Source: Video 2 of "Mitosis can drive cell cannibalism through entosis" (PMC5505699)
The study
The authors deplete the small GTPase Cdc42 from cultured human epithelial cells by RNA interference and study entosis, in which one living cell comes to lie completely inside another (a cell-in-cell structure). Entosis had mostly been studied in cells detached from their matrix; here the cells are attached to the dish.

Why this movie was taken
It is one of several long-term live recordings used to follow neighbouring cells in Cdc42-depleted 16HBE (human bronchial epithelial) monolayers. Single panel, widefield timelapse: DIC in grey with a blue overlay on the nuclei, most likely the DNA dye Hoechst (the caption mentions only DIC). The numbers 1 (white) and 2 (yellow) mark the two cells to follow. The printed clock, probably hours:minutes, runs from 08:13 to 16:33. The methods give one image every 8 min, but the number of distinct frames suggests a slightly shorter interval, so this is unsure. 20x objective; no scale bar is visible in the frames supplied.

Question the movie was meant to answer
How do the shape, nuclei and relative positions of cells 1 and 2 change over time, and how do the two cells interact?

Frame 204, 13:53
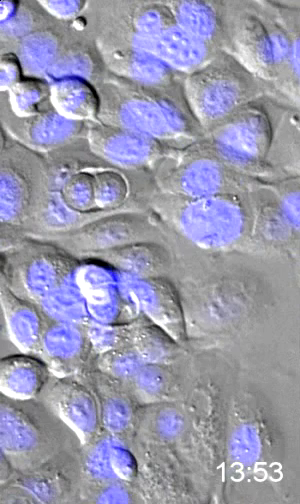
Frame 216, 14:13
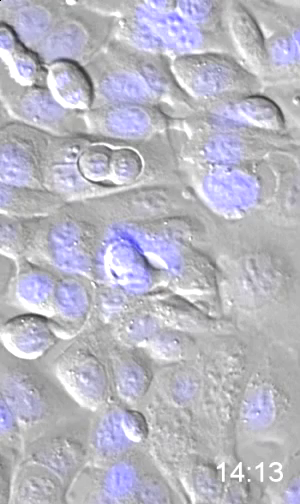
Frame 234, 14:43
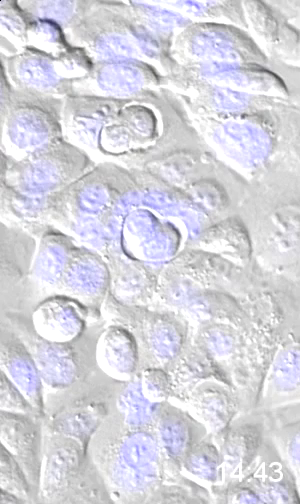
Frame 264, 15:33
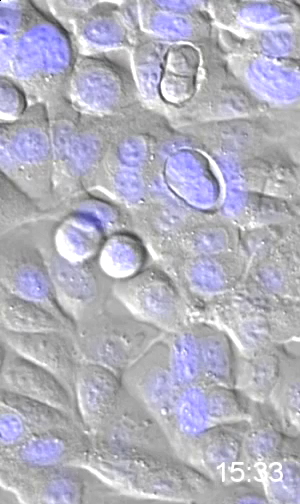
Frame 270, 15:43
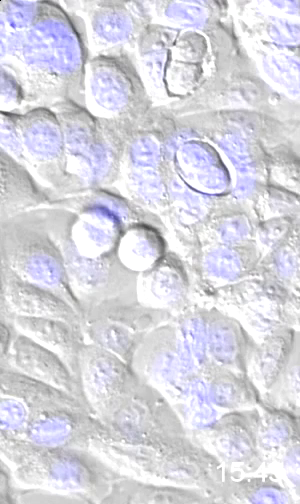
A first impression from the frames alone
The enclosed daughter pair turns about a quarter turn beside a stationary host nucleus. At 14:13–14:23 the partition between the daughters runs across a pair lying side by side. At 14:33–14:43 the outer daughter rides upward. By 15:23–15:33 the daughters lie end to end with the partition roughly at right angles to its earlier direction. Cell 2's nucleus stays on the same side of the pair, so the whole field has not simply rotated. The notes describe sliding and repacking but not a net rotation, which goes the same way through the intermediate frames. Established knowledge: cell doublets in tight confinement can rotate coherently through actomyosin and polarity. Inference: adherent sisters in a vacuole may be a natural confined doublet, or cell 2's cytoskeleton may be turning the vacuole. Rotation would require the pair to be mechanically unanchored from the host, which bears on whether a free vacuole exists. It starts about when the DNA signal fades, so the two may be linked.

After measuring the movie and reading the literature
Swallowed sister cells turn inside their host
In one host cell, two enclosed sister cells turned together by about 70 degrees in about 50 minutes and then nearly stopped, while landmarks in the host and the surrounding cells did not turn with them; why they turned was not tested.

What cannot be tested comes first: these movies have no actin, myosin or membrane label, no depth and no inhibitor, so the cause of the turn is open.

A cell that divided while being taken into its neighbour leaves two daughters side by side inside the host. The first reader claimed a later quarter turn beside a stationary host nucleus. The turn is there. For about half an hour before 14:23 the line joining the daughter nuclei lies within 10 degrees of horizontal. It then climbs through 3, 13, 28, 43, 67 and 75 degrees in six images, ending at 15:13. The partition, marked separately, goes from 10 to 81 degrees. By 15:33 the net turn is 60-66 degrees, rather less than a quarter turn. The partition and both nuclei can be followed, so one partition is not replaced by another.

The field does not explain it. A line through neighbouring nuclei wavers by 13 degrees and returns. The host's vesicles shift up to 27 degrees the other way and return, so the host is not strictly still. Its nucleus stays on the left by eye only.

The host also changes shape. Its taut lower border lets go near the start, and it goes from about 2.3 times longer than wide to nearly round (hand-drawn). My preferred reading, at 0.42, is that a loosely held two-lobed body swings round as its container rounds up. The timing fits only loosely: some rounding comes before the turn and some after it. Active turning by the daughters, or by the host, remains possible.

Repetition is limited. A second two-lobed enclosed structure in this movie does not turn. Of five other movies, only Video 8 (HCT116) has a side-by-side pair. It turns about 110 degrees in four hours, of which 55 degrees occur while the host's upper nucleus holds its bearing; that nucleus moves at other times. So 2 of 3 such structures turned, at very different speeds. This shows that the pair can move relative to host landmarks, not that a fluid-filled vacuole exists.

A link with the fading DNA signal is untested. Much of the loss is display scaling, though frame 264 suggests some real dimming or defocus.

The source paper prints both orientations in Figure 2b, at 13:03 and 15:03, with no comment found. Rotation of confined cell pairs is known (PMC4686989). What remains new is a measured case inside an entotic host, within a small open search.

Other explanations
1. Active rotation of the pair by its own cortex and polarity. For: steady, unit-like turn; a larger turn in the same sense in Video 8. Against: stops after about 70 deg; slight opposite drift before; the second enclosed structure does not turn; no cortical marker. 0.25.
2. Host cytoskeleton moves the vacuole. For: the border rearranges, host vesicles shift up to 27 deg the other way, and host nuclei shift in Video 8. Against: no host cytoskeleton was imaged; vesicles return to their bearing while the pair does not. 0.22.
3. Sliding, partition remodelling or out-of-plane tumbling as the main cause. For: some sliding at 228-240; projected nuclear spacing falls from 29 px to 19-25 px; nuclear line and partition differ by up to 15 deg. Against: both move together in small steps and partition and nuclei can be followed. 0.09; some tilt is likely and cannot be measured in a single DIC plane.
4. Field rotation, recropping or display artefact. Excluded in practice by neighbours, vesicles and the second structure. 0.02.

DNA fading: much of the blue loss is display scaling (median background 173 to 214, blue excess p97 88 to 45, frames 222-234). Frame 264, with background near that of 222, still has dim inner nuclei (4-8 versus 59-66), so some real dimming or defocus is likely. A causal link is untested.

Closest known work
Nearest opened: PMC4686989 (passages), a model of coherent angular motion of confined cells, which cites spontaneous rotation of two tightly connected confined cells and of pairs on micropatterns, and (reference list only) rotating acini (Tanner 2012, Wang 2013). Same: a confined cell pair turning together. Differs: no living host; continued rotation. Left as new: measured turning of a sister pair within an entotic host, in two events.
PMC5505699 (source; passages, Figures 2 and 6 opened): both orientations of this event printed; no remark on turning found.
PMC9803321 (passages opened): doublet shape model, no match for rotation.
PMC4091095 (opened): entotic invasion, no match for rotation words.
PMC9943890 (abstract opening only): rotating epithelial colonies.
PMC3194661 (abstract opening only): describes emperipolesis as wandering of lymphocytes inside other cells; movement within a host is an old idea.

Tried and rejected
Automatic tracking of neighbours and of the host nucleus slipped for several seeds; only hand-checked positions were used for the controls. Blue centroids are dim from 246 on, so the partition was measured separately. Rejected: field rotation; the pair following the host's long axis; sustained spinning. Kept as uncertain: host rounding as the cause. The word 'stationary' for the host is too strong: the host moves, changes outline, and its vesicles shift by up to 27 deg in the opposite sense. Frame 301 repeats frame 300.

